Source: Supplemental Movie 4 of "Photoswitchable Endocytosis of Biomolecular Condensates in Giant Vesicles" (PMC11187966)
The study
A cell-free system. The authors mix giant unilamellar vesicles (GUVs) containing a light-switchable lipid with droplets (condensates) of the soybean storage protein glycinin, and use light to test how the state of the membrane affects its contact with the droplets. The lipid, azo-PC, switches from trans to cis under UV (365 nm) and back under blue light (458 and 476 nm lasers).

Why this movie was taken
It is a large-field view with several vesicles and condensates at once, complementing close-ups of single pairs. GUVs are POPC:azo-PC 1:1, with membrane labelled by 0.1 mol% Atto-647N-DOPE (green). Condensates, formed at 150 mM NaCl, are labelled with the water-soluble dye sulforhodamine B (magenta). Vesicles contain sucrose and sit in NaCl solution. It is a single-panel confocal time-lapse. The sample is exposed to UV and blue light in turn, and printed labels mark the illumination. The clock runs from 00:00 to 00:56 (about 56 s, 45 frames). Scale bar 20 µm.

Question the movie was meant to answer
Does switching the illumination change vesicle shape or the contact between vesicles and condensates, and does any change differ between pairs or persist when the light is changed?

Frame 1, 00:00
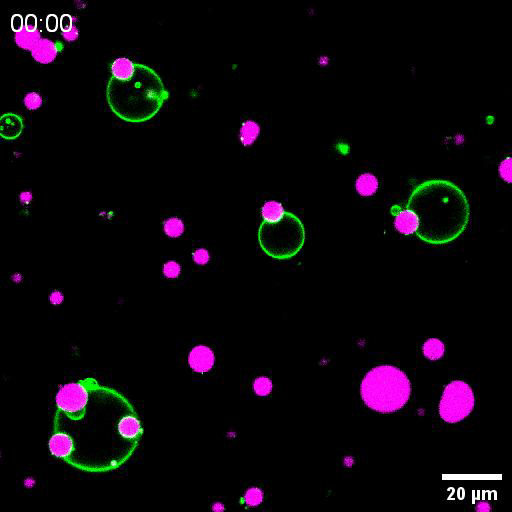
The system is a set of soft compartments that meet by wetting: lipid vesicles filled with sucrose, and liquid droplets of condensed glycinin in the surrounding saline. Where a droplet touches a membrane, adhesion favours spreading and wrapping, while membrane tension, bending stiffness and the droplet's own surface tension set how far this goes. Half the lipid is azo-PC. In other work, its trans-to-cis switch under UV enlarges the area per lipid and softens the bilayer. Because enclosed volume changes little over seconds, the extra area should become slack that can feed wrapping, and blue light should take it back. The experiment tests this on many pairs at once.

No illumination label is printed yet, so I take this as the starting state, with azo-PC probably mostly trans. The vesicles have smooth, near-circular contours, suggesting little free excess area, although a few carry small buds or internal vesicles that could hold some in reserve. Wetting is partial: three vesicles each hold one droplet pressed into the membrane. The large vesicle holds three, and the one on its inner side lies mostly within the vesicle outline, with membrane signal around its rim, so it is probably already deeply wrapped. Pairs therefore start unequal. Many droplets are free, serving as membrane-free comparisons.

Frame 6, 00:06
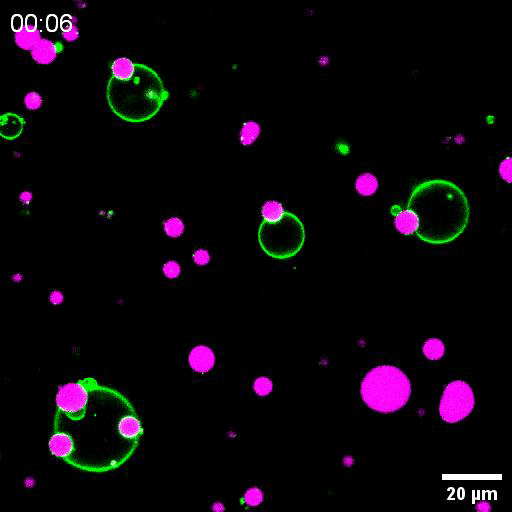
Before any illumination label appears, the vesicle–droplet pairs hold steady. Over 6 s no contact spreads or retracts, the vesicle contours stay smooth and nearly circular, and the three droplets on the large vesicle keep their different depths of engagement. Adhesion, membrane tension and droplet surface tension are therefore probably close to balance, or are relaxing too slowly to see. This is the baseline for judging a light response.

The motion that does occur is inside the vesicles: small lumenal vesicles wander, one of them near the droplet contact in the upper vesicle, as expected for Brownian motion in sucrose solution. This refines my earlier idea of reserve membrane: vesicles that roam freely are probably detached and could not readily feed area to the outer bilayer, whereas the attached buds still might. The elongated free droplets also keep their shape, so their relaxation is slow or they are held, perhaps by the substrate.

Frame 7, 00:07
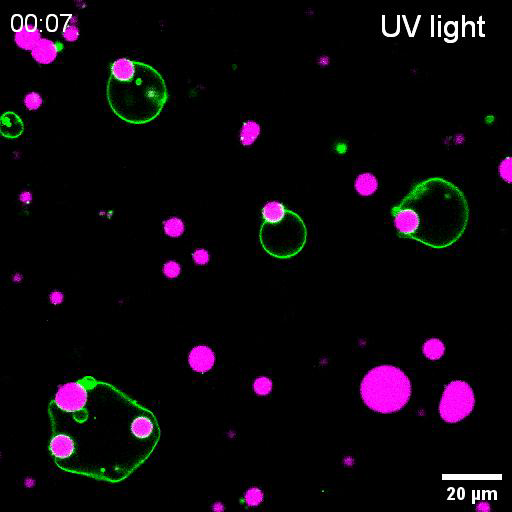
UV has made the membranes slack within about a second, and every pair starts spending that slack on wrapping, at different speeds. The large vesicle has lost its round shape for a broad, angular outline, nearly 30% wider, as expected if trans-to-cis azo-PC enlarges membrane area faster than volume can adjust and tension collapses. Its sucrose lumen is probably denser than the saline, so a slack vesicle may also flatten, and one slice then overstates the area gain. Outward buds on the upper vesicle's wall and beside the inner-side droplet shrink or vanish, so reserve membrane may be joining the main surface.

Adhesion can now pull membrane over the droplets. The right-hand vesicle has become teardrop-shaped, advancing around a droplet that previously protruded. On the large vesicle, the inner-side droplet sits inside the outline with its own membrane rim, the lower one is more deeply enclosed, and the wall has climbed roughly 30° further up one flank of the largest, while the membrane cap beneath that droplet rounds into a vesicle. On the middle droplet, the uncovered arc shrinks from about 215° to 135°. The upper droplet has moved in only slightly. One slice cannot show whether necks to the outside remain. Free droplets keep their shape, which argues against UV simply deforming the condensates.

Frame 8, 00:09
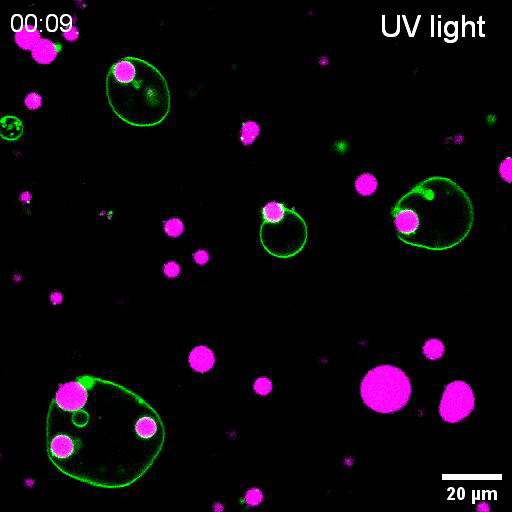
Wrapping spreads while the vesicles go on widening. In the upper vesicle, the droplet that sat in the rim now lies inside, with the outer contour passing around it and a membrane signal over its whole surface, and the vesicle itself has turned oval. The lower droplet on the large vesicle has likewise moved behind a continuous outline. The membrane probably pays for this with cis-azo-PC area, drawn over each droplet by adhesion, though one optical slice cannot show whether narrow necks remain. On the upper vesicle, the outward wall bud has now disappeared from the slice, so its membrane may have been spent too.

The large and right-hand vesicles have widened further, by roughly 5–10%. The large one is losing its angles, and the right-hand one is filling out from its teardrop, with a thick membrane fold on one side. The small edge vesicle now contains many bright membrane spots, possibly excess area stored as inward buds. The middle droplet gains cover more slowly, its rim creeping up both flanks to leave about 105° bare, so slow wrapping rather than no response sets this pair apart. The largest droplet is still partly exposed. Free droplets are essentially unchanged.

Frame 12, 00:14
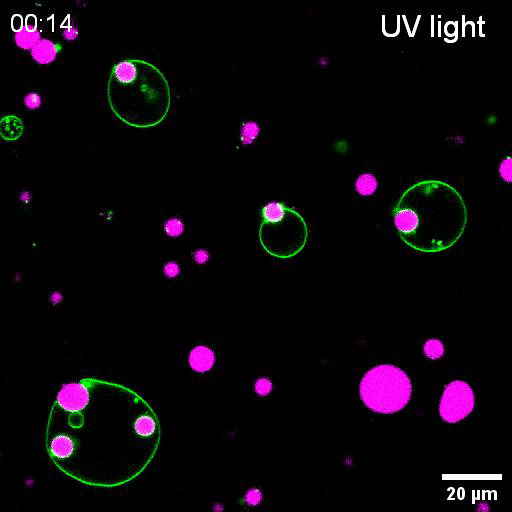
Wrapping is finishing in the fast pairs and continuing in the slow one, while leftover area goes into inward membrane structures. The right-hand vesicle turns from a flat-sided shape with a thick inward fold into a near-circle within about a second. As it rounds, its droplet sinks to about 90% of its depth inside the vesicle outline by about 00:11, although its outer face still meets the contour. The vesicle's membrane clumps now sit just inside its wall on opposite sides. Buds or tubules would take up excess area and let the outer membrane regain some tension. The study's condensate-free vesicles also form inward threads and buds under UV, so droplets are not needed for this. In sugar-only solutions, azo-PC vesicles instead bud outward (PMC10625111), so the sugar–salt difference may set the inward direction here.

The large and right-hand vesicles pass their widest at about 00:09–00:10 and then narrow by several per cent. Vesicles flattened while slack may be rounding up again, and stored membrane may contribute. The upper, inner-side and lower droplets stay inside. On the middle droplet, the bare arc shrinks further, to about 80°, so this contact is still advancing; the largest droplet remains partly exposed.

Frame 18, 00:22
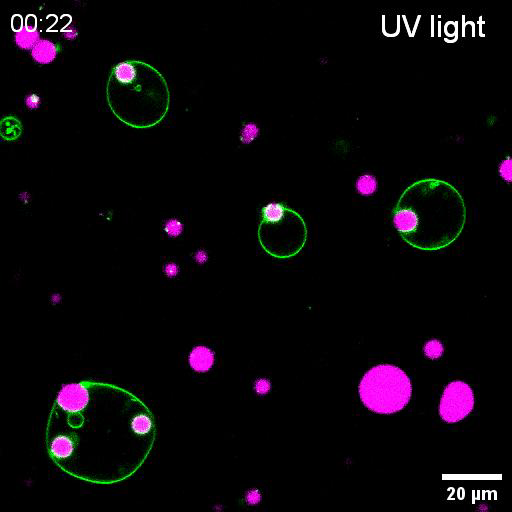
The fast pairs have settled under continued UV, but the middle vesicle goes on wrapping its droplet. Its membrane rim creeps up both flanks until only a narrow gap of some 20–40° remains at the outer face, so over roughly 10 s of UV this pair moves from partial wetting to near-complete cover. Slow advance of the contact line, limited perhaps by the little slack a small vesicle can offer, would explain the delay. The upper, inner-side and lower droplets stay inside, the right-hand one stays deeply engulfed, and the largest remains partly exposed.

The large vesicle's outline keeps narrowing, by roughly 5%, mostly on the side carrying the inner-side droplet, which moves inward with the wall and so is probably still attached to it. Slow rounding in height or further storage of membrane could explain this. Small free droplets dim and shrink in section while the largest free one widens slightly, so the focal plane is probably rising away from the substrate. That may exaggerate the middle droplet's cover a little.

Inward structures keep rearranging: one clump in the right-hand vesicle leaves the slice, and the small edge vesicle's spots become fewer and larger, perhaps by clustering.

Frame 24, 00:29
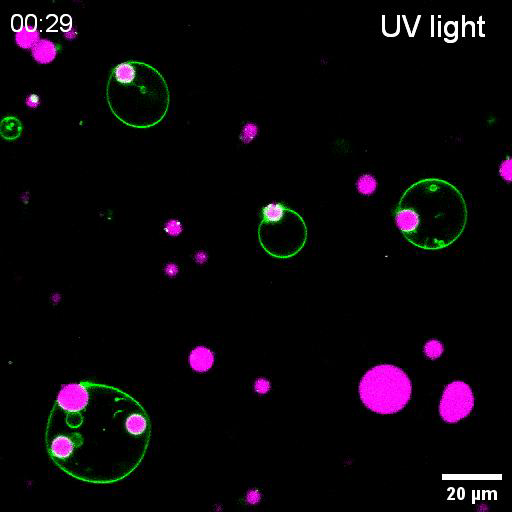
Under continued UV, the large vesicle is now visibly storing membrane as inward tubules while its outer contour keeps tightening. Short, curved membrane threads become distinct in its lumen from about 00:25, near the wall above the inner droplet, and a membrane bud beside the lower droplet sharpens. Meanwhile the vesicle narrows by another 4–5% and becomes rounder. Small free droplets barely change in brightness or size, so focus drift now seems a weaker explanation for the narrowing, and area transfer into tubules a better one, though rounding in height could add to it. Inward spontaneous curvature probably stabilises these tubules.

The right-hand vesicle does likewise: one wall-associated clump resolves into a small ring, others gather at the opposite wall, and a short thread appears in its lumen.

Contacts now stay put in every pair. The inner droplet again travels inward with the wall, supporting attachment. The middle droplet, whose wrapping had been advancing, holds near-complete cover with at most a narrow bare gap at its outer face, and the largest droplet remains partly exposed. Stored area is therefore not visibly feeding further wrapping.

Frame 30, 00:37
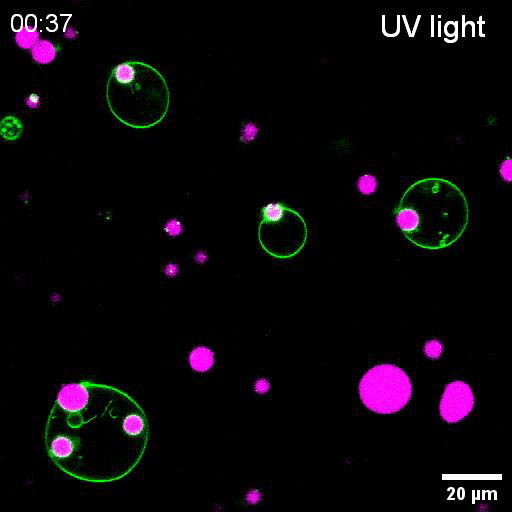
Under continued UV, the large vesicle keeps its excess membrane as inward tubules, and these now appear longer and better connected. From about 00:33 a thin thread extends from the round lumenal vesicle below the largest droplet, reaching roughly 5 µm by 00:37. Longer curved threads and a small loop also lie near the inner droplet. Growth could account for this, but flexible tubules swinging into the optical slice would look similar, so length here is not a reliable measure of stored area. The thread does suggest that this lumenal vesicle belongs to a tubule network, which may still join the outer bilayer, so it could be recoverable reserve.

The large vesicle narrows only about another 2%, again carrying the inner droplet along, so its tightening is slowing. In the right-hand vesicle, the wall-associated clumps keep rearranging, while its size barely changes.

No contact visibly changes: the engulfed droplets stay engulfed, the middle droplet stays nearly covered, and the largest remains partly exposed. Storage and wrapping still appear uncoupled.

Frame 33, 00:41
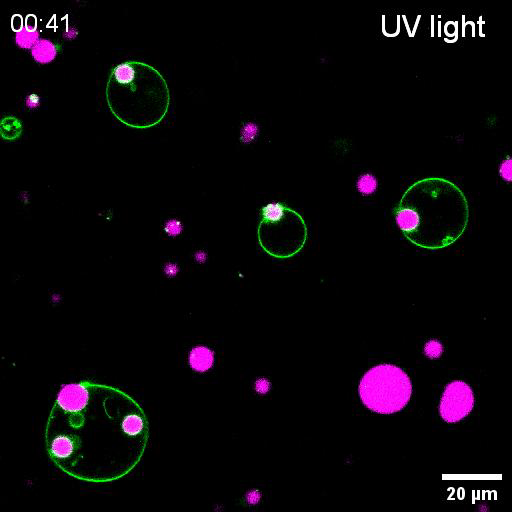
The pairs are at a near-steady state under UV, with the large vesicle's tightening now nearly stopped: its width changes by no more than about 1%, and the inner droplet holds its place beside the wall. Area transfer into inward structures has probably come into balance with outer-membrane tension. No contact advances or retreats. Engulfment has settled at different depths. The upper, inner-side and lower droplets lie behind a membrane outline, the right-hand one still meets the contour with its outer face, the middle one is nearly covered in place, and the largest is partly exposed.

The stored membrane stays mobile. The thread beside the large vesicle's lumenal vesicle is gone within about a second, while a curved thread near the inner droplet lengthens in view. Such fast turnover favours flexible tubules swinging through the optical slice over real growth, and weakens the case for a connected network. In the right-hand vesicle, scattered membrane pieces leave the slice or gather beside the wall, and the small edge vesicle's spots merge into fewer clumps, probably by clustering.

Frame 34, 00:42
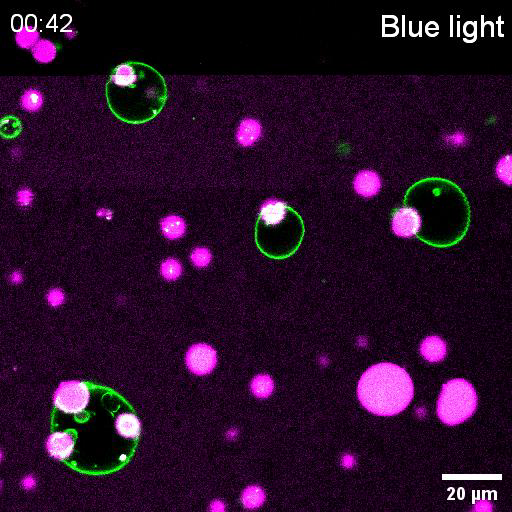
Blue light is taking membrane area back, and some engulfed droplets are being expelled within about a second. Cis-to-trans switching should shrink the bilayer and restore tension, making wrapping costly again. The large vesicle narrows by roughly 14%; its lower droplet now bulges outward, and its inner-side droplet reaches the contour. The right-hand droplet also protrudes again, so deep engulfment there is reversible. This implies that these droplets were still open to the outside through necks.

The middle vesicle is drawn into an egg shape, and the bare cap on its droplet begins to widen. The upper vesicle has already narrowed but its droplet remains inside; blue began partway through this scan, giving the upper pair the shortest exposure. Inward tubules persist in the large vesicle, so stored area is not fully recovered, while the right-hand vesicle loses a wall-associated clump from view.

Free droplets brighten and look larger too, probably because the blue lasers excite sulforhodamine B, so this is not evidence of swelling. Vesicle lumens stay darker than the dye-containing surroundings, suggesting that the membranes remain sealed.

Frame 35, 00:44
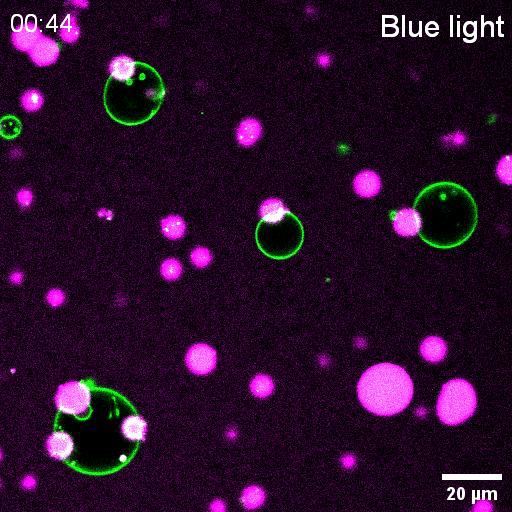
Blue light has now reversed wrapping in the upper pair too: its droplet has moved nearly 3 µm, from inside the vesicle to bulging out through the contour. Its earlier lag therefore probably reflected late exposure during the scan, and the droplet must have kept an open neck. As cis-azo-PC returns to trans, the shrinking bilayer probably pulls taut and slides off the droplets, leaving smaller contact patches.

The middle pair unwraps as well, its membrane signal retreating to the vesicle-facing part of the droplet while the vesicle becomes rounder. The right-hand vesicle shrinks by several per cent and its centre moves roughly 3 µm away from its droplet, taking the pair further apart than before UV, but adhesion still holds them together. On the large vesicle, the inner-side droplet now protrudes clearly, where before UV it lay mostly within the outline. For these two pairs the reversal has gone past the starting state.

The membrane clump beside the largest droplet and the small membrane body on the right-hand droplet's outer face come back at the sites they held before UV, so they look like restored structures rather than leftover area. Short tubule pieces and lumenal vesicles do remain, so recovery of stored membrane is incomplete.

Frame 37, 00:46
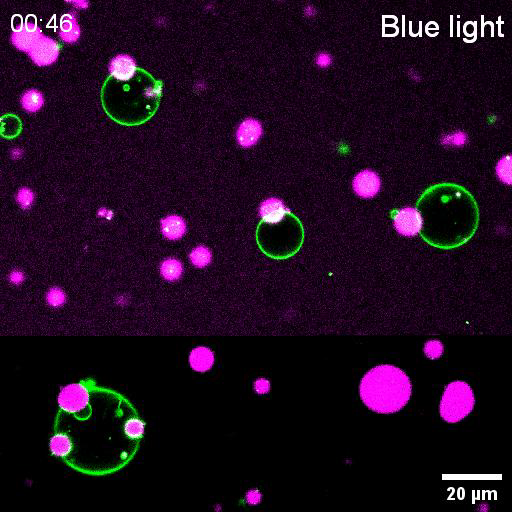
Blue light has brought the pairs close to a new balance: wrapping stays reversed, and adhesion still holds each droplet in a partial contact. The upper pair finishes last. By 00:45 its vesicle has retracted from the droplet and become rounder, and a membrane bud stands out again on its far wall, close to where one sat before UV. Its return suggests that outward buds are a feature of the tense, trans-rich membrane that UV had erased, not area waiting to be reabsorbed. The right-hand vesicle edges slightly further from its droplet, and the membrane body on that droplet's outer face is again a small ring, as at the start. The middle pair is unchanged.

The blue excitation seems to stop partway through the last scan: droplets scanned afterwards return to their smaller, pre-blue appearance, strengthening the view that their apparent swelling was optical. Without that glare, the inner-side droplet still carries membrane around most of its rim but sits further out than before UV, while the lower one is back near its starting depth. The large vesicle keeps its tightened size, and a thread ending in a small bulb shows some inward membrane persists.

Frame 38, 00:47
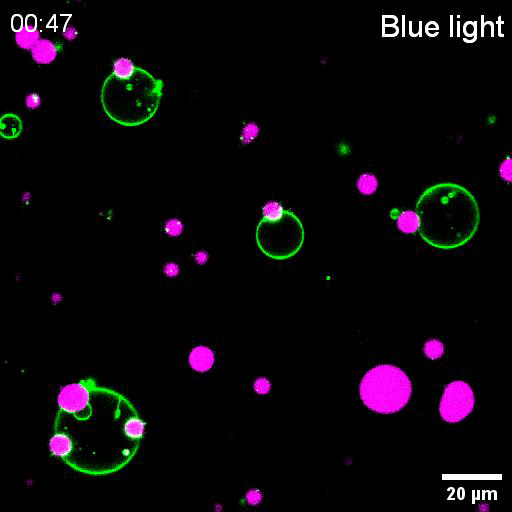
The pairs hold their unwrapped state, and the blue excitation now seems absent from the whole scan although the label remains. Vesicle sizes and contact positions change little, and no droplet is re-engulfed. This is expected if azo-PC has returned to trans, its thermally stable form, so that the tightened membrane needs no continuing blue light.

Every droplet in the upper field now looks smaller and the surrounding dye haze is gone, while the vesicles keep their outlines, which confirms that the apparent swelling was optical. Seen without it, the upper and middle droplets have slightly under half of their depth inside the contour, the upper close to its starting depth and the middle slightly deeper than at first. The right-hand droplet is mostly outside and held by a small patch, clearly less wetted than before UV, as the inner-side droplet is too. Final contacts therefore differ between pairs, probably through tension, available area or how far each membrane slid back.

The large vesicle's bulb-tipped thread appears to join the outer wall, suggesting still-connected reserve membrane. The upper vesicle's lumen also holds several small membrane pieces that were not in view before UV, so some area probably remains stored inside.

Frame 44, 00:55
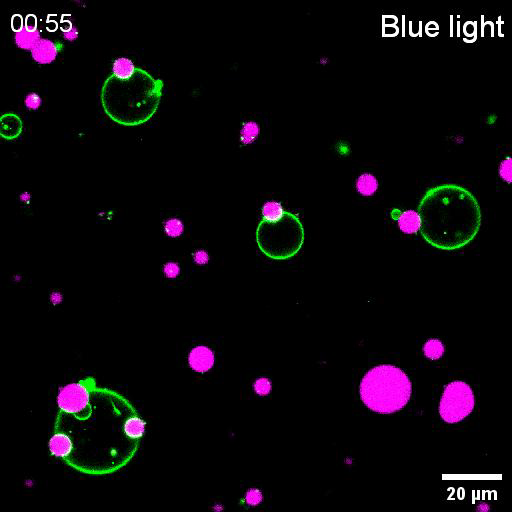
The unwrapped state persists: over these 8 s no droplet is re-engulfed or released. All four vesicles narrow by only 1–2%, and as small free droplets grow slightly in section at the same time, a settling focal plane may explain that. With the blue excitation apparently off, this fits azo-PC remaining trans and adhesion being balanced by restored membrane tension, at a different depth in each pair. The right-hand vesicle and its droplet drift together by about half a micrometre, so even this small contact patch holds.

The structures that returned under blue stay in place: the upper vesicle's wall bud, the large vesicle's clump beside the largest droplet, and the ring on the right-hand droplet's outer face. All have settled close to their pre-UV sites. Lumenal vesicles keep wandering, without visible net reabsorption. The large vesicle's thread changes from a bulb-tipped strand reaching the wall to a shorter piece with no visible wall connection. It may simply have swung out of the slice, but my suggestion that it is connected reserve is now less certain. The light response is thus largely reversible for wrapping, while some inward membrane persists.

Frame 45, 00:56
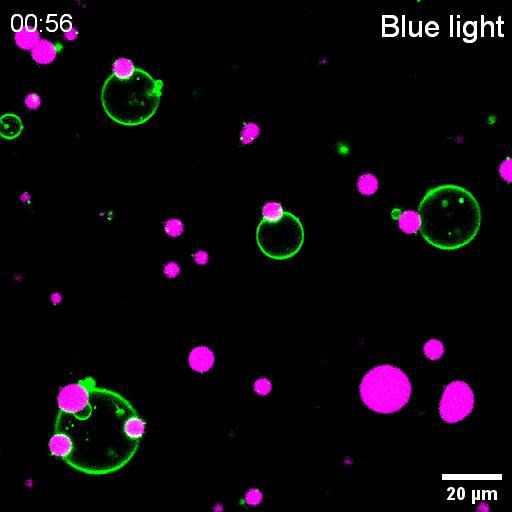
The vesicle–droplet pairs stay at their unwrapped balance to the end: in this last second no contact spreads, retracts or breaks, and vesicle sizes do not measurably change. Restored membrane tension and adhesion therefore still probably offset each other, at a different depth in each pair.

Only the lumenal membrane moves. The large vesicle's short thread now appears as a compact spot with a faint tail, and the bright lumenal vesicle below it blurs out of the slice while small specks appear near the opposite wall. Changes this fast favour tumbling and diffusion over reabsorption. The small vesicle beneath the largest droplet, by contrast, keeps its place. It is again a cap spread against the droplet, as before UV, so it probably adheres there.

One UV–blue cycle thus shows wrapping that reverses in every pair that wrapped. The upper, middle and lower droplets end near their starting depth, and the right-hand and inner-side ones end less wrapped than they began. Some inward membrane persists. The movie does not test whether the response can be repeated.

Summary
Glycinin droplets wet lipid vesicles, with adhesion opposed by membrane tension and bending. Before UV (00:00–00:06), contacts were steady. UV, from 00:07, probably enlarged the bilayer through cis-azo-PC and lowered its tension. The vesicles widened, the large one most, peaking near 00:09–00:10. Within about 2–4 s the upper, right-hand, inner-side and lower droplets were deeply engulfed. The middle vesicle wrapped its droplet more slowly, the bare arc closing from about 215° to 20–40° by 00:22. On the largest droplet the wall climbed one flank, but it stayed partly exposed. To 00:41 contacts then held, while the large vesicle narrowed and showed inward tubules. Blue light, from 00:42, shrank vesicles and pushed droplets outward within about 1–3 s, so these droplets had probably kept open necks. Contacts then held to 00:56, after the blue excitation had apparently stopped at 00:46.

The wall bud, the clump beside the largest droplet and the ring on the right-hand droplet existed at 00:00 and returned under blue. Only the extra lumenal threads and specks suggest leftover storage.

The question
Yes: illumination changes both vesicle shape and contact, clearly within this one cycle. Compare 00:00 with 00:10 for expansion and engulfment, with 00:22 for the middle pair, and 00:37 with 00:46 for reversal. Responses differ in speed and extent: fast and deep on four droplets, slow but nearly complete on the middle one, small on the largest. Wrapping persisted through UV and reversed under blue. By 00:56 vesicle sizes were within a few per cent of their start, and the upper, middle and lower contacts nearly so, but the right-hand and inner-side droplets were less wrapped than at first. Persistence and mechanism are only partly answered: there is one cycle, one optical slice whose focus drifts slightly under UV, and no vesicle lacking azo-PC. Pure POPC vesicles did not respond to UV in other work (PMC10625111), and free droplets here largely kept their shape, so the membrane is the likelier responder.

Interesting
1. The three outer membrane structures shrank, faded or vanished under UV, then returned at about the same sites under blue. Buds may open into the vesicle surface and re-form at persistent necks, perhaps through changing spontaneous curvature. Reappearance is clear; mechanism uncertain, since they could leave the slice. Test with fast 3D imaging over repeated cycles.

2. Two droplets ended less wrapped than they began, with vesicle size nearly unchanged: centre spacing rose from about 10.8 to 13.1 µm in the right-hand pair and from 11.0 to 12.5 µm for the inner-side droplet. Contact may depend on history, or blue light may leave more trans azo-PC, and so a tenser membrane, than the starting state had. The shift is clear; cause is a guess. Test with repeated cycles, a blue pre-exposure, contact angles and aspirated vesicles at set tension.

3. The large vesicle became about 35% wider, then slowly narrowed as tubules appeared. Condensate-free vesicles in the study's first movie also widen (by up to about 18%), bud inward, narrow slowly and regain nearly their starting size over two cycles, so this needs no droplet. A 35% wider sphere would have over 80% more area, whereas reported azo-PC gains reach only about 20–25% (PMC10625111). Flattening, or a slice first cut below the widest level, probably adds to it. Test with volumetric imaging and membrane and volume measurements, varying the sugar–salt asymmetry.

